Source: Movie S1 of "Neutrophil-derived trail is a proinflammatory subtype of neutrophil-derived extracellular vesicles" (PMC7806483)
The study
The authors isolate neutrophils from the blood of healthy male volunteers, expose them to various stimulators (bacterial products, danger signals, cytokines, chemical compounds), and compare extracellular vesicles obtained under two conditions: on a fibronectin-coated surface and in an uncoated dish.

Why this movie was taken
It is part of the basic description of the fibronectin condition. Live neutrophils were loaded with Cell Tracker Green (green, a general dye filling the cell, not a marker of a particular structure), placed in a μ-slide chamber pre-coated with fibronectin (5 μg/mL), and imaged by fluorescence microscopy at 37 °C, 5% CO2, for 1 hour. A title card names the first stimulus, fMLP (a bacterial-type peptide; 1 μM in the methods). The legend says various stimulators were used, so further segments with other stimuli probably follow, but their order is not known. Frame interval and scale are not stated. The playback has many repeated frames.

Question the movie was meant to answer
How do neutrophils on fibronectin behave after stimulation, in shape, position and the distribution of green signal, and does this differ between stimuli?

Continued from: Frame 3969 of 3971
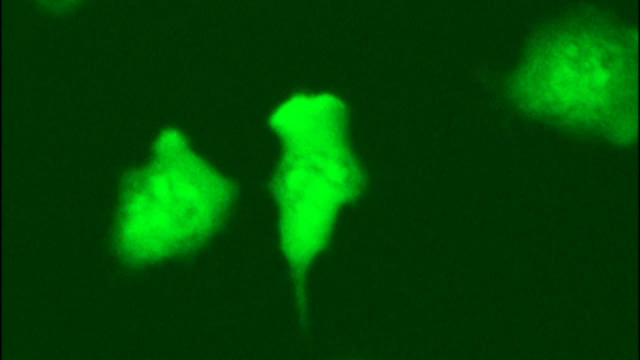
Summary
Neutrophils crawl by pushing out an actin-driven front and contracting and releasing the rear. Here rears often stayed attached, probably through integrins on fibronectin, so advancing bodies drew dye-containing cytoplasm into tails and tethers. Frame interval is unstated, so times are frame numbers. With fMLP, a long tether dimmed as the cell left its anchor in two bouts (by 361). With LPS, a cell spread, then contracted (425–721). With C5a, a cell went from shuffling to polarised crawling (785–1081). With S100B, a bulbous rear was drawn into a tether, whose far part vanished and left a faint patch (by 1441). With HMGB1, one tail left an isolated spot and a rear bulb followed its cell on a thin neck (1505–1801). With TNFα, spread cells mostly held their ground (1873–2161). With IFNγ, a pinned corner limited travel (2233–2529). Crawling with rear fibres or tails appeared with TGFβ (by 2881, with reversals), L-NAME (2953–3249), PMA (3313–3609) and IL-4 (3673–3969).

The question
The movie answers partly. Many neutrophils polarise, crawl and keep tapered, dye-filled rear attachments: C5a at 1081 and IL-4 at 3969 show this well. Clear crawlers end about 1.3–1.7 cell widths from their start, while others stay round or spread in place, as at 1873 (TNFα) and 2953 (L-NAME). Dye lies mainly in the body, with weak signal in tails and along some former paths; the best remnants are under S100B at 1441 and HMGB1 at 1801. Release of vesicles is never resolved, because scission and thinning below detection look alike. Differences between stimuli cannot be judged: each shows few cells, responses vary within a segment, display settings change, and no unstimulated cells are shown. The companion movie without the stated fibronectin coating (Movie S2) looks different: the cells that could be followed end within a quarter of their own width of their start and put out short processes and beads around their edges, as under fMLP and PMA. Trails therefore go with crawling, although chosen fields and unknown timing limit this comparison.

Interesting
1. Trailing material comes in different forms: a beaded strand (785), a large tethered bulb (1801) and a knob that gives way to a thin tail (by 3969). Tube pearling and uropod stretching may yield different vesicles. Confidence is moderate for the forms, low for the mechanisms. Test with membrane dye, super-resolution imaging and myosin II inhibition.

2. Protrusion and travel separate: the IFNγ cell extends lobes while one corner stays nearly pinned (2233–2529). Rear release, rather than protrusion, may limit crawling and trail length. Confidence is moderate. Test with traction-force imaging, varied fibronectin density and β1- or β2-blocking antibodies.

3. Cells crawl under PMA and IL-4, which are not chemoattractants (3313–3969), whereas a PMA cell in Movie S2 stays put and beads at its edge. Fibronectin or isolation-induced priming may suffice for crawling. Confidence is low without controls. Test with unstimulated cells on fibronectin and inert surfaces, tracked blind; compare early and late PMA responses.

